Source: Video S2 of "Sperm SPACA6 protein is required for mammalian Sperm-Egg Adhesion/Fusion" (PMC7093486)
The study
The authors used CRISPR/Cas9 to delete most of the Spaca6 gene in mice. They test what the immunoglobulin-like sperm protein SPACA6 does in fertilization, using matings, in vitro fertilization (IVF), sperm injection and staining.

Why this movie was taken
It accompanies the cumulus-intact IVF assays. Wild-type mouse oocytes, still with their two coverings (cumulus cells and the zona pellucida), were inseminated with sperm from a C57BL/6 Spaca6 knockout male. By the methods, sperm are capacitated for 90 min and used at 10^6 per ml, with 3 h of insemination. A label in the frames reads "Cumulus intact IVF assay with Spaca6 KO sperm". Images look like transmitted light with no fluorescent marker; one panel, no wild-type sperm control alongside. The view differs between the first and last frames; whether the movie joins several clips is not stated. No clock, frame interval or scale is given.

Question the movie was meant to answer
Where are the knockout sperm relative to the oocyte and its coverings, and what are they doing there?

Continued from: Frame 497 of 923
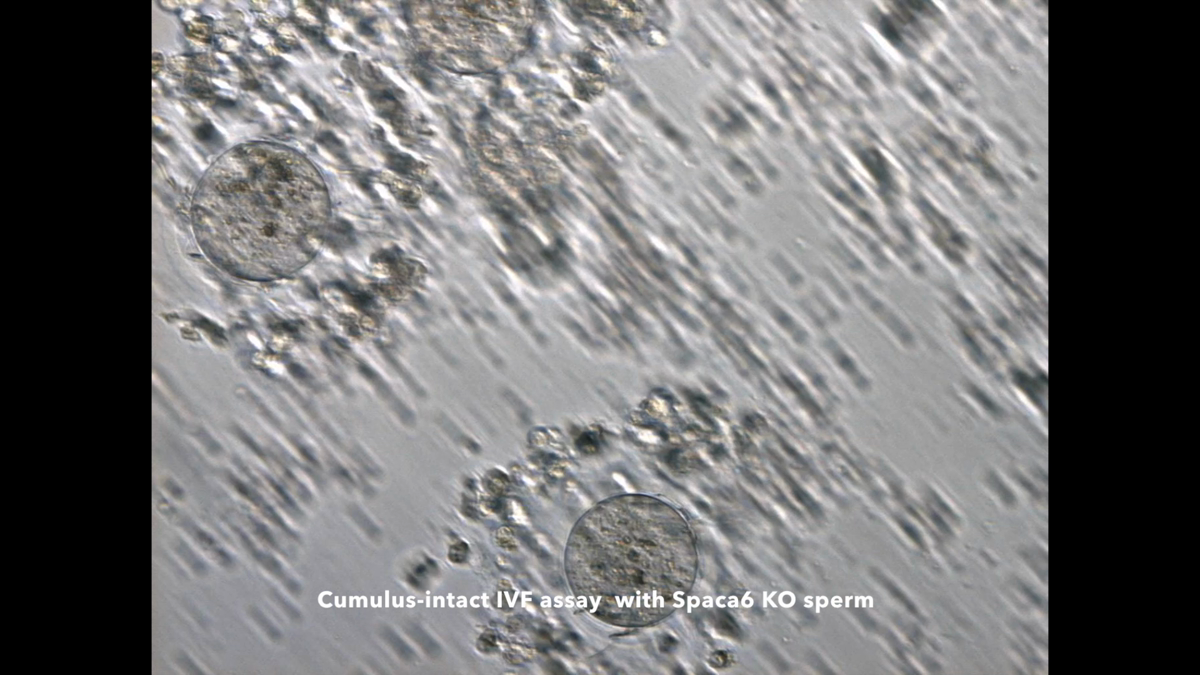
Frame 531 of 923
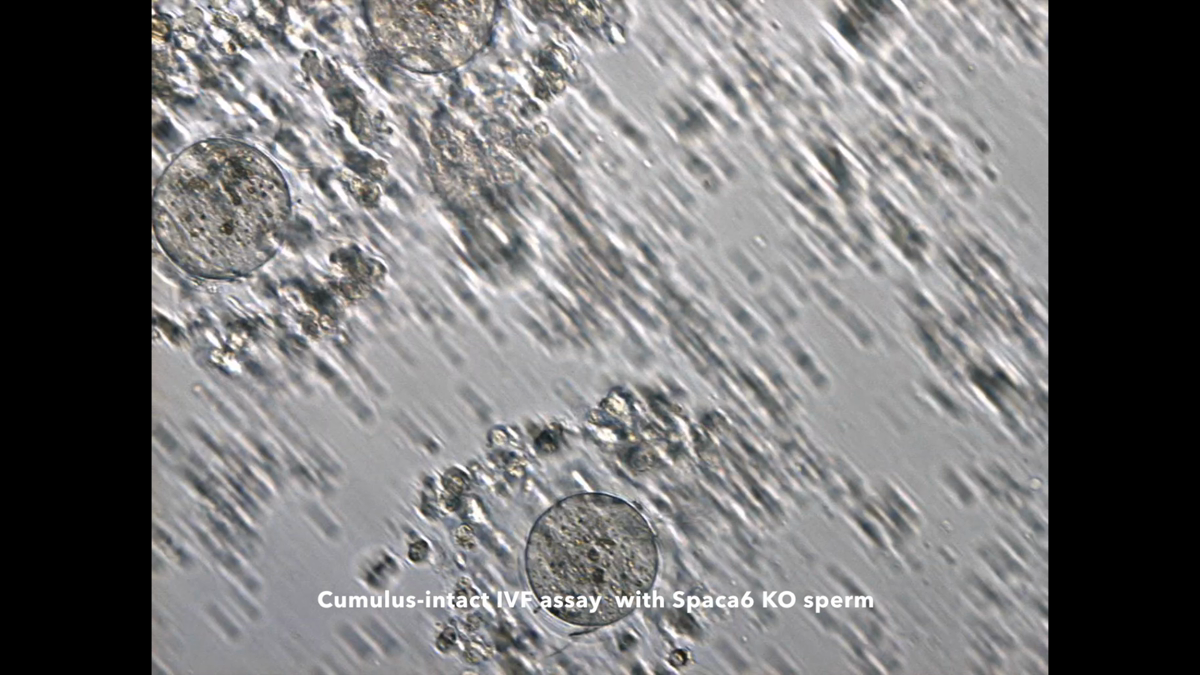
Knockout sperm are moving along the second oocyte's surface inside its zona. On the margin nearer the first cumulus group, one dark head travels about its own length along the membrane towards another, so that the two end up close together, while the egg's granules keep their places. On the far side the rod with its line beyond the rim again switches between lying flat with a gap and reaching obliquely to the membrane. Focus sharpens and softens as the stage moves, but it would not carry one head towards its neighbour.

In the outlying oocyte a dark rod keeps its position in the perivitelline gap until the gap leaves the view. A small dark speck on the other side of that egg stays just outside the membrane; it is too small to call a sperm.

The stage carries everything sideways by about 30% of an oocyte diameter. An oval, granule-poor patch lies under the second oocyte's membrane near the moving heads; a metaphase II spindle would look like this, but so might a pronucleus. Neither oocyte divides, and no head is taken in.

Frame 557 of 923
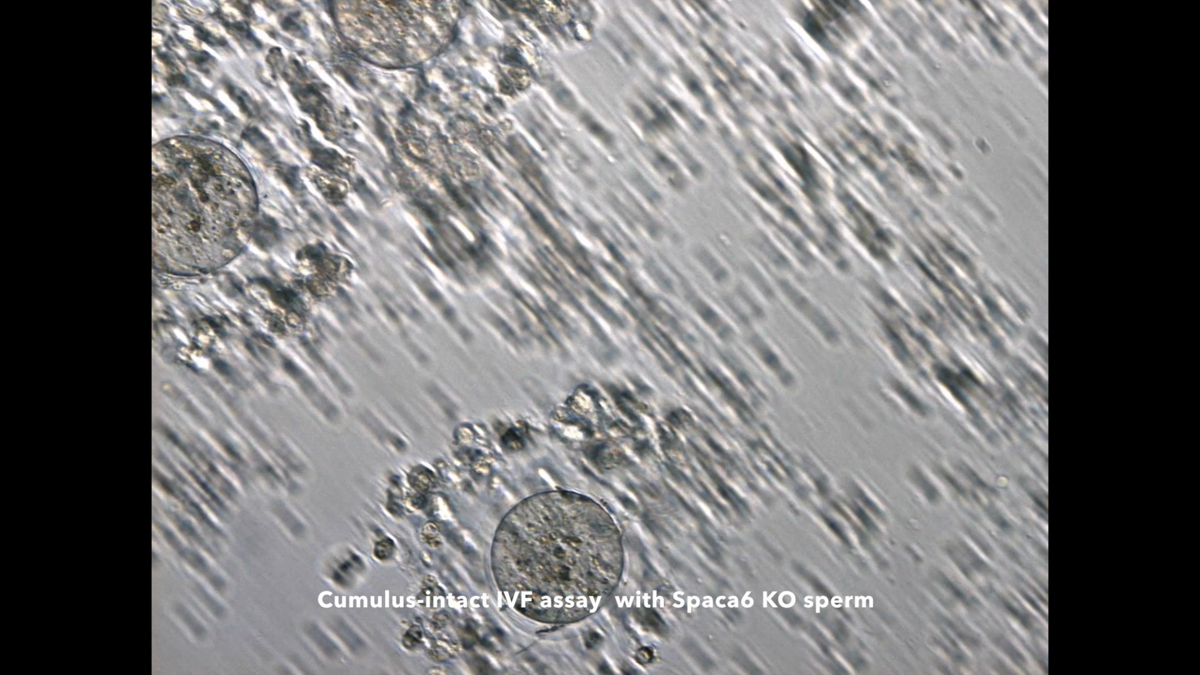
Sperm lacking SPACA6 remain outside the membrane of the second group's oocyte, with no sign that any is being taken in. Two dark heads stay close together on the margin nearer the first cumulus group, inside the rim, and their spacing and tilt change slightly as the stage moves. They have been in this region for some time, so they are resident sperm and not new arrivals. On the far side, the rod keeps its place between membrane and rim and its tail-like line still runs out beyond the zona.

The stage carries everything sideways in two steps by about a quarter of an oocyte diameter, so fine changes in this short interval are blurred, and beating is harder to judge than position. The outlying oocyte is now cut off on its open side, which hides the sperm there; marks still cluster at its margin facing the second group.

Both oocytes stay round and undivided in the parts still visible, and their cumulus does not loosen further. Heads that stay outside the membrane are compatible with a block before fusion, but fusion by another, unresolved sperm cannot be excluded.

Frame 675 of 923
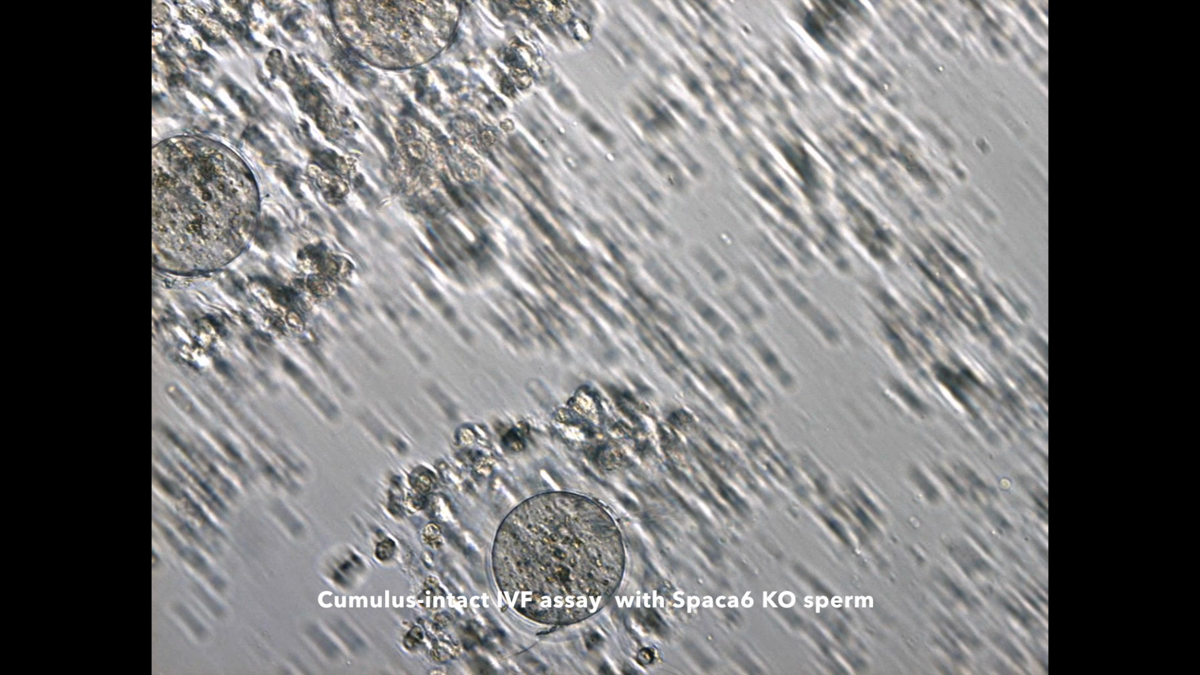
Sperm lacking SPACA6 are plainly motile inside the zona of the second group's oocyte. The stage is still, so this is the cleanest view of them. On the margin nearer the first cumulus group, one dark head at first rocks over a few micrometres; from about frame 630 a second appears further along, and the two move back and forth over an arc of roughly a quarter of the egg's diameter. They slide between membrane and rim, which places them in the perivitelline space. A small speck at the zona on another side keeps its angle throughout, so neither drift nor focus makes this movement.

On the far side, the sperm whose tail line crosses the rim rocks its inner end against the membrane in regular cycles, each about 30 to 40 frames, while the line outside stays in place. In wild-type mouse sperm, a tail held in the zona drives such head movements on the membrane, and they stop when fusion occurs (PMC12894720). Continued rocking suggests that this sperm has not fused, though the playback speed is unknown.

The granule-poor oval patch persists. Neither oocyte divides, and no head enters.

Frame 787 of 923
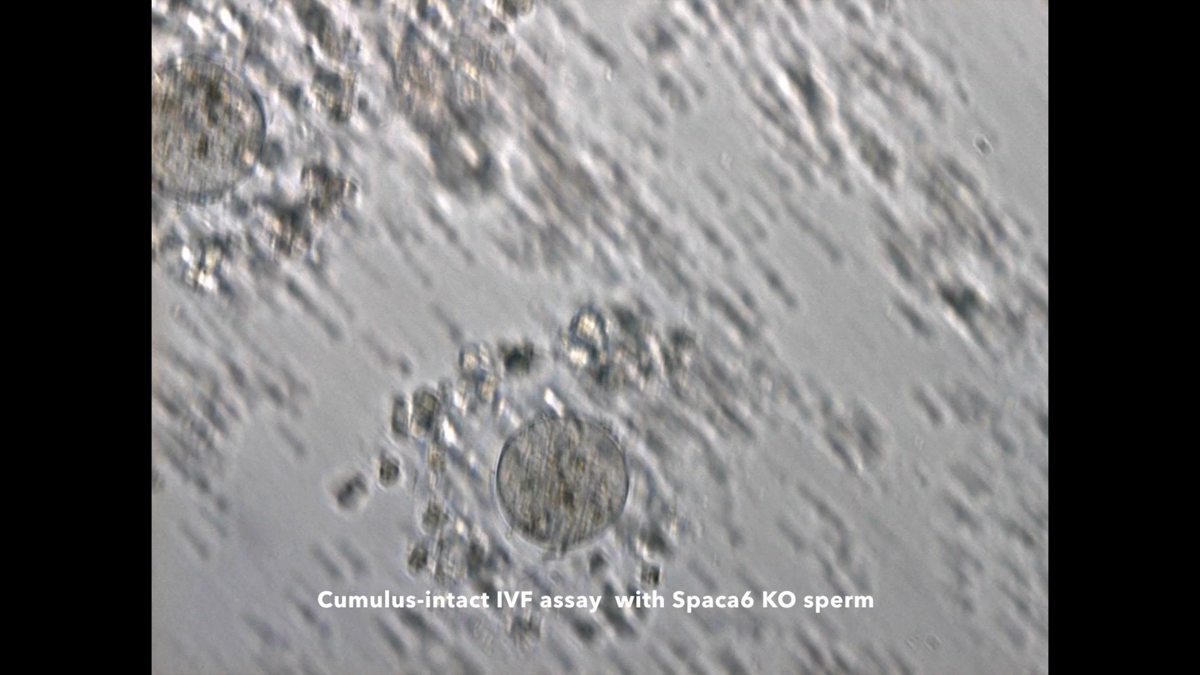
Several knockout sperm go on swimming in the second oocyte's perivitelline space. While the stage is still, three dark heads at times share the margin nearer the first cumulus group, passing back and forth along the membrane and changing their spacing. On the far side the sperm with its tail line beyond the rim keeps rocking its inner end against the membrane, without stopping. More than one motile sperm beneath the zona suggests that the zona was still penetrable after the first had entered, as expected if no fusion has triggered its block, but in mice that block is slow and several sperm can enter even normally fertilized eggs.

The stage then drifts one way and reverses quickly by about three quarters of an oocyte diameter. Smearing hides sperm detail in the current frame, so their apparent loss is not detachment.

An oval, smoother patch persists beneath the margin where the heads swim, about a fifth of the egg's diameter long. In unfertilized mouse eggs the metaphase II spindle excludes granules in this way, so an unactivated egg is plausible, but an early pronucleus is not excluded. Neither oocyte divides.

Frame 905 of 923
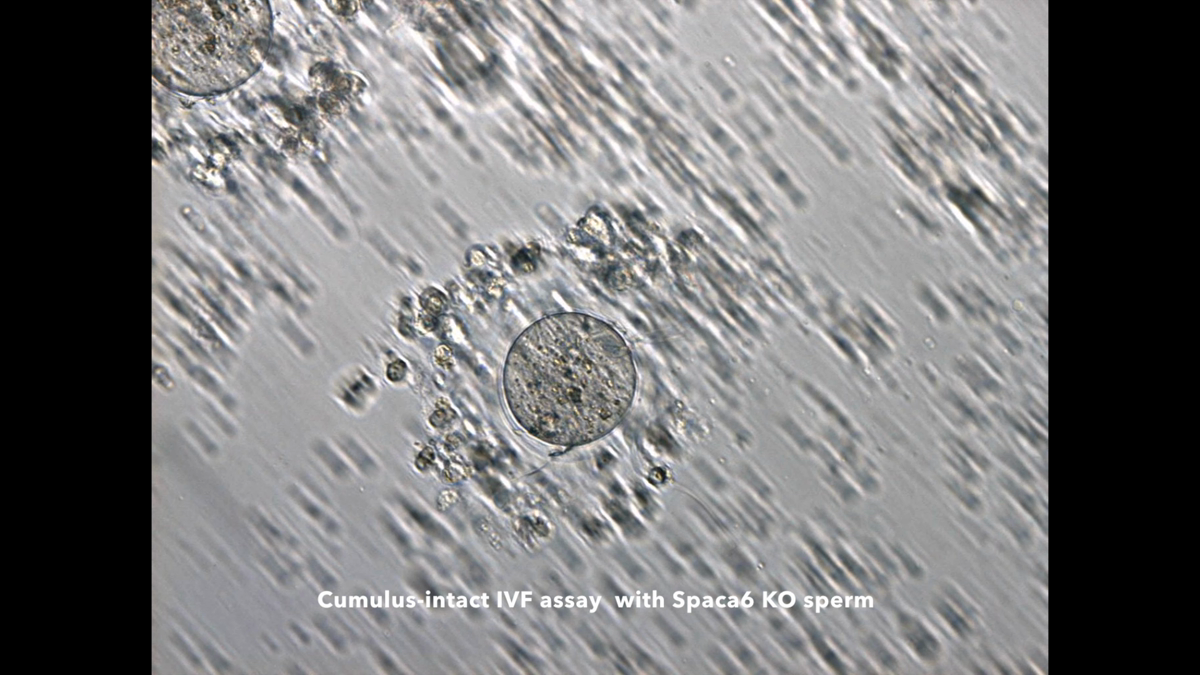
Sperm lacking SPACA6 are still beating in the second oocyte's perivitelline space after the stage stops. The rod on the far side lies inside the rim, and its inner end reaches obliquely to the membrane, then draws flat with a gap, in repeated cycles of about 30 frames. Its fine line runs outward beyond the rim and stays in place. The sperm has therefore probably brought its head through the zona with its tail still held there, and works against the oocyte without going in. The cumulus cells hold still and stay sharp, so this is movement of the sperm.

Dark heads near the granule-poor patch also shift along the membrane, and another dark mark sways over the oocyte's face beside it, probably a sperm lying above the egg in the same space. A fine curved line in the cumulus beside the egg is a plausible tail of one more sperm outside.

The granule-poor patch persists in sharp focus with faint lines along it, so it is a real cytoplasmic region; a metaphase II spindle is the likelier reading. The oocyte stays undivided, and no sperm is seen entering it.

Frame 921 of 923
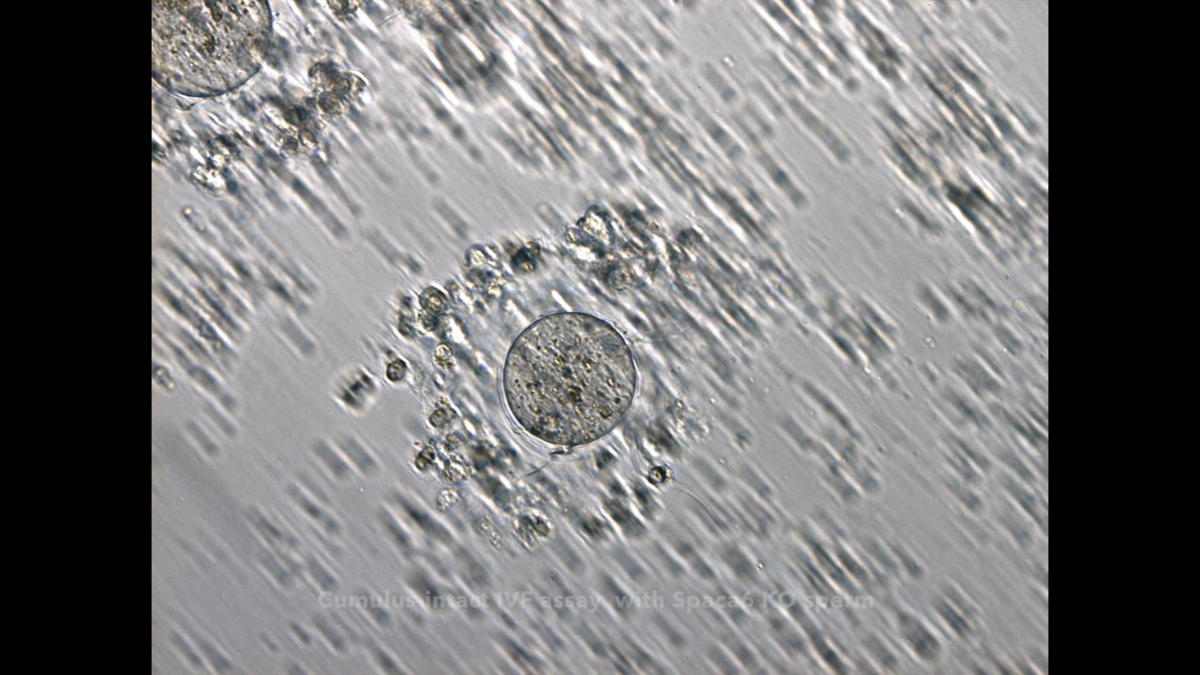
The sperm at the far side of the second oocyte goes through another rocking stroke. Its inner end draws back from the membrane and the head lies flatter, while the line beyond the rim, the egg's granules and the nearby cumulus cells stay in place. This continues the regular rocking seen before, so it is a live sperm anchored by its tail and not passive drift. The head is not drawn into the egg. The dark mark over the oocyte's face sways as well, and heads remain along the margin by the granule-poor patch.

That patch, oval and with faint lines along it, is probably the metaphase II spindle of an unactivated egg, although overlying tails could add to the lines.

Overall, knockout sperm pass the cumulus, cross the zona and stay motile in the perivitelline space of two eggs, while at least one more beats in the outer zona. They reach the membrane and are not seen to enter, which fits a block at adhesion or fusion. Transmitted light cannot separate those two steps, and there is no wild-type comparison here.

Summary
Normally, capacitated sperm pass through the cumulus, penetrate the zona pellucida, and adhere to and fuse with the oocyte membrane. This movie samples wild-type oocytes meeting sperm that lack SPACA6. With no clock, time is given by frame number.

From the first frame, sperm are at the outlying oocyte. One sits in the outer zona and beats its tail around a fixed head; it is still beating around frame 485. Others move in the perivitelline gap, where heads and tails keep changing place. The egg turns by about 7 degrees within its coat by frame 100, then holds its orientation. Larger displacements are stage movement.

From about frame 375, the second group's oocyte shows the same. On its far side a sperm lies inside the rim with a tail line running out beyond it, and rocks its head end against the membrane in regular cycles until frame 921. On the margin nearer the first cumulus group, one to three heads slide back and forth along the membrane (clearest at 571–733, still present at 845–921). No sperm is seen entering an oocyte, and none of the oocytes in view divides.

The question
Knockout sperm pass through the cumulus, cross the zona and gather in the perivitelline space, where they stay motile: some swim along the membrane, and others rock in place. At least one more is held in the outer zona. So neither the cumulus nor the zona is where these sperm finally stop.

They reach the oocyte membrane and remain outside it. This fits other mouse work, in which Spaca6-null sperm accumulated in the perivitelline space and could not fuse (PMC7261011). The movie itself cannot separate failed adhesion from failed fusion, and it has no wild-type comparison.

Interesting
1. Several motile sperm share one perivitelline space (frames 1–525 in the outlying egg, 571–921 in the second). The zona may have stayed penetrable because no fusion triggered its block; the slowness of that block is the alternative. Confidence is high that several are present, low for the cause. Counting sperm per egg over time with wild-type sperm alongside, plus a ZP2-cleavage assay, would test it.

2. The sperm on the second oocyte's far side rocks against the membrane from about frame 379 to 921 without stopping. In wild-type mouse sperm, such movements are driven by a tail held in the zona and stop at fusion (PMC12894720). Continued rocking suggests no fusion by this sperm; confidence is moderate because playback speed is unknown. Hoechst preloaded into the oocyte would report fusion by transfer to the head, and zona-free binding would test adhesion.

3. An oval, granule-poor patch lies under the second oocyte's membrane (about 503–921), roughly a fifth of the egg's diameter long. A metaphase II spindle, and so an unactivated egg, is likelier than a pronucleus. Confidence is low to moderate. Tubulin and DNA staining of the same egg would decide.

